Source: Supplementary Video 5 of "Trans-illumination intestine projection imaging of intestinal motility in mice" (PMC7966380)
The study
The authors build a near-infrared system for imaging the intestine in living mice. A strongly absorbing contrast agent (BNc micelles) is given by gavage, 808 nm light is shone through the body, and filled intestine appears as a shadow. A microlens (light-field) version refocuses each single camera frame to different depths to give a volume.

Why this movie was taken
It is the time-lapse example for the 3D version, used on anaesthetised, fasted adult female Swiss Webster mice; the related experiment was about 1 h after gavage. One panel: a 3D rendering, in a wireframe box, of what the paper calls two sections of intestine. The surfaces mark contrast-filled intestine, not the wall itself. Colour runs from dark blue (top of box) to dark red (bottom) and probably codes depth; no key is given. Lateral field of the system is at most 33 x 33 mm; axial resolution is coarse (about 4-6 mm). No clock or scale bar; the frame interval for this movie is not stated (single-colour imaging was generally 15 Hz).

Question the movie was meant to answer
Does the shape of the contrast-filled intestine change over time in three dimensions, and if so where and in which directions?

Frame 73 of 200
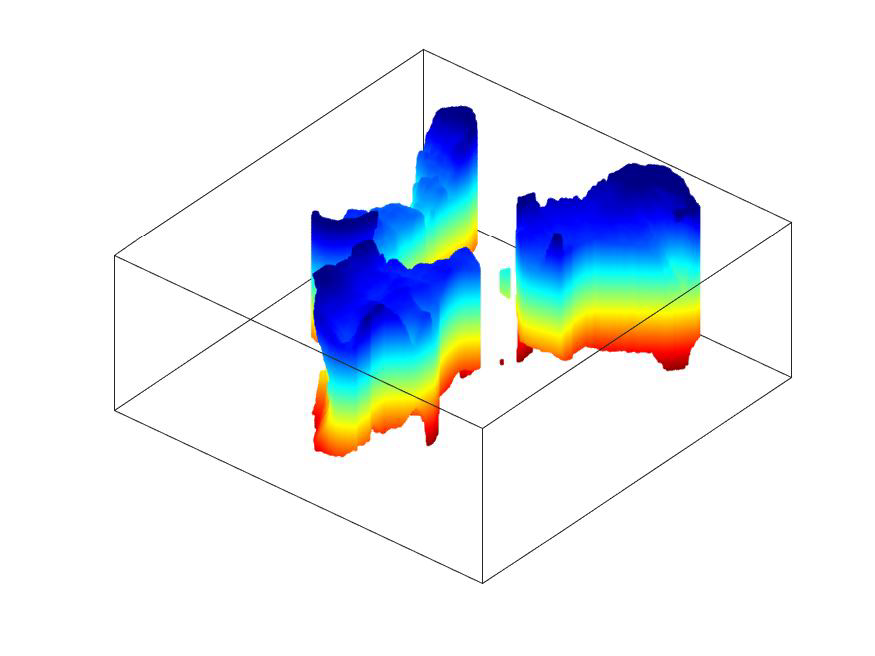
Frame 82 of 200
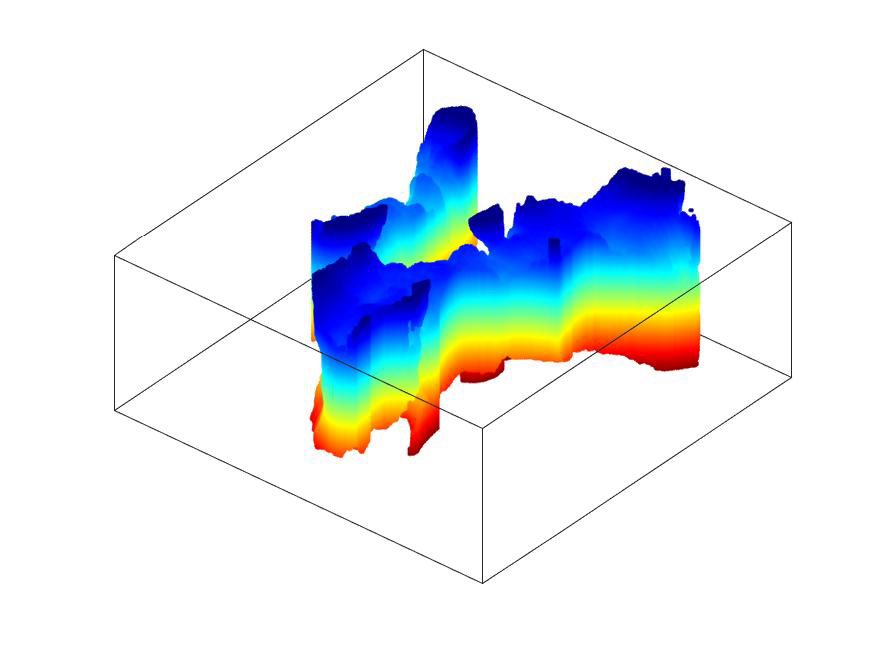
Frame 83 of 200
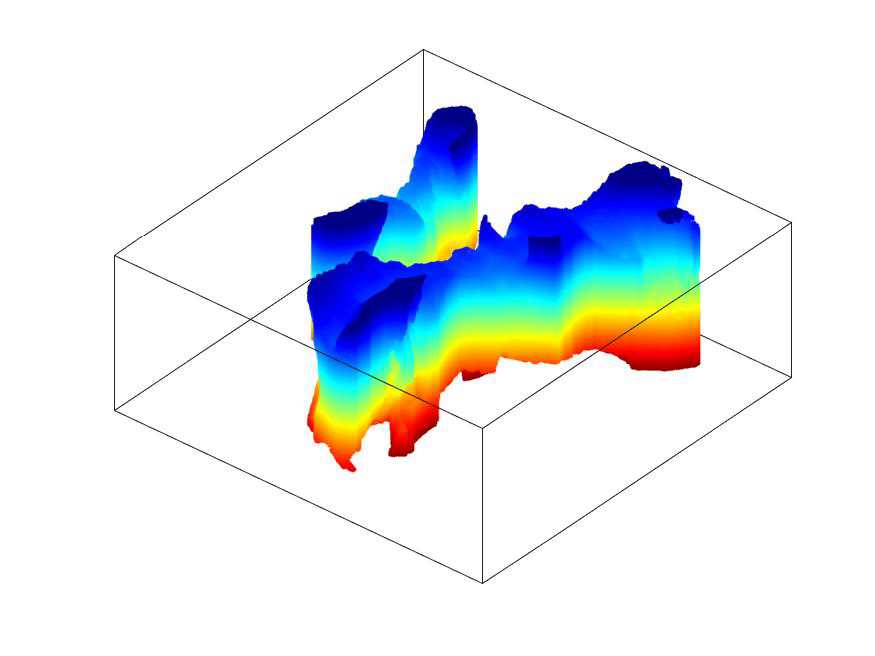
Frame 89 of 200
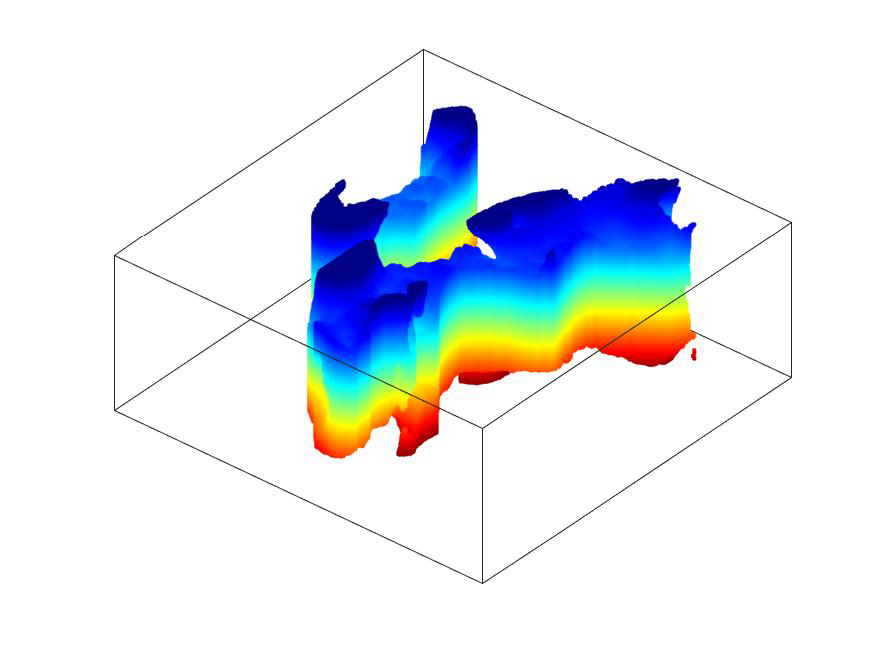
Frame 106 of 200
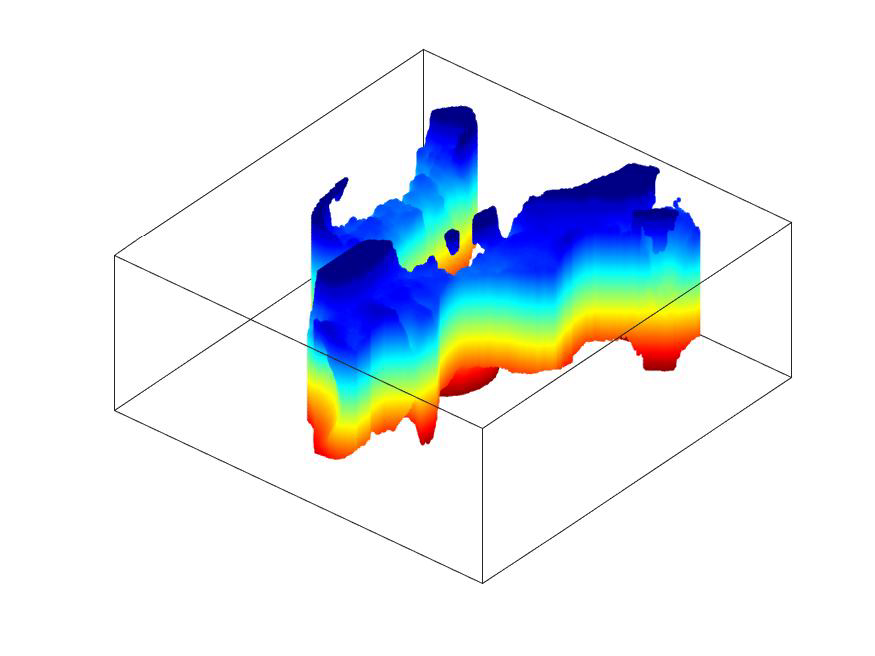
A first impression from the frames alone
Divisions start at nearly even intervals (63, 108, 155, 200), on a different period from the whole-gut jumps. Seen in frames, with onsets taken from the notes and bracketed by joined/split pairs here (61/63, 106/109, 154/160, 195/200): divisions open 45, 47 and 45 frames apart. The jumps are 21-30 frames apart and less regular. Relative to the nearest jump, the onsets fall about 1 frame after, 5 before, 12 before and 4 after, so the two rhythms are not locked one to one. This was not noted before. It argues against breathing causing the cuts and fits a local pacemaker driving circular muscle, or a beat between pacemaker and excitability (inference). Weak points: there are only three intervals, and no opening occurs near frame 17, where backward extrapolation predicts one. The starting gap, closed at 13, would imply one longer interval. The rate cannot be given because the frame interval is unknown.

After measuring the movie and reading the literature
Gut pinches and whole-view jolts differ in rate
In one loop of gut in one anaesthetised mouse, pinches come about every 3.2 seconds while whole-view jolts, probably breaths, come about every 1.7 seconds, and the paper's own Fig. 8d already plots both from what appears to be the same recording.

The tests that would settle this, a breathing trace, electrical recording or blocking contraction, do not exist here. The cause is therefore inferred, and some timing evidence goes against full independence from breathing.

What is seen is clear. In one gut section of one mouse, contrast-free gaps open at frames 63, 108, 155 and 200, so three intervals of 45, 47 and 45 frames. Jolts of the whole scene peak at 11, 33, 61, 83, 113, 141, 166 and 195, 26.3 frames apart on average.

The longer record is already printed. Fig. 8d is a 33 s space-time map, which I read by hand from enlarged crops. Eight of eight jolts match its streaks at 15.03 frames per second, and five of five gap positions match its dark patches with r = -0.99. I infer that it is the same recording. The divisions are thus about 3.0-3.1 s apart.

Ten complete onsets in the map are 2.6-3.7 s apart, mean 3.16 s, so the even spacing in the movie was partly luck. Streaks come every 1.68 s, or 36 per minute, a plausible breathing rate (inference). There are 1.87 streaks per contraction, with onset steps from 1.46 to 2.36, so one fixed ratio does not hold throughout.

Against independence, the last four of eight mid-time steps are close to two streaks, and onsets fall in two phase groups of five, leaving 46% of the cycle empty (chance about 0.04, worked by hand and post hoc). The single-cluster tests gave p 0.34 and 0.09. The display threshold may explain the groups, because a jolt can trigger a crossing. Temporary locking to breathing remains possible.

Near frame 17 the gut may have narrowed weakly instead of skipping a beat, but this starts at a jolt and is only suggestive. The cut site moves along the gut.

Of two other movies opened, one supports the reading. In Video 4 the gut loop has a 0.33 Hz peak while background and skin follow 0.72 Hz, although breathing power is stronger in one of two loop regions and the loop's minima are uneven. Video 3 could not test it.

The best explanation is ordinary segmentation with breathing superimposed. The rate fits the paper's 0.380 +/- 0.085 Hz for anaesthetised mice, and the authors credit pacemaker cells. The observation stands; the pacemaker reading is plausible but untested. The rhythm is already in the source paper, and only an inconclusive timing comparison is left.

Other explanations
1. Breathing causes or entrains the cuts, one per second breath: not the whole record (1.87 on average, onset steps 1.46-2.36), but the last 4 of 8 mid-time steps are near 2. About 15-20%, including temporary locking. 2. Rendering threshold: clean full-depth edges show that a threshold sets the exact onset frame, and a jolt can trigger the crossing, which would explain the onset-phase groups. It does not create the slow rhythm, which is in the intensity map Fig. 8d. Likely true for onset timing, about 3% as the whole cause. 3. Beat between pacemaker and excitability: compatible with the shifting site and with the authors' two-pacemaker account; not testable here. 4. Travelling peristalsis: the first five sites are about 14, 10, 13, 7, 10 mm, not one steadily travelling band; slow drift of the patches does occur. Unlikely.

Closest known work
Nearest opened: PMC7966380 (source): plots this rhythm, apparently from the same recording, and explains the pattern as pacemaker-driven segmentation. Left as new: only the unstated timing comparison between contractions and streaks, which is inconclusive. PMC3989585 (opened, passages): segmentation as very rhythmic, mainly stationary contractions from ICC slow waves modulated by a slower rhythm; the passages read make no in vivo breathing comparison. PMC4740389 (opened, passages): mouse intestine contraction intervals of 1.2-1.5 s and a coupled-oscillator model; faster than the 3.2 s here. PMC7494877 (not opened, search opening): contraction amplitude modulation at frequency steps. PMC4885742, Huizinga 2014 (could not be opened).

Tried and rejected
Fixed every-second-breath locking over the whole record (not excluded for its second half). A single fixed neck. A truly absent beat near frame 17 (suggestive only). Duplicate frames as a timing artefact. Video 3: peaks at 0.27-0.73 Hz mixed with body-outline motion, at an assumed 15 frames/s; unusable. Video 4 results that went against a clean separation: in one of two loop regions and in the left limb the breathing band is stronger than the slow band (ratios 0.83 and 0.41), and the loop's band-passed minima are uneven, 2.5-3.9 s; its 15 frames/s is also assumed.

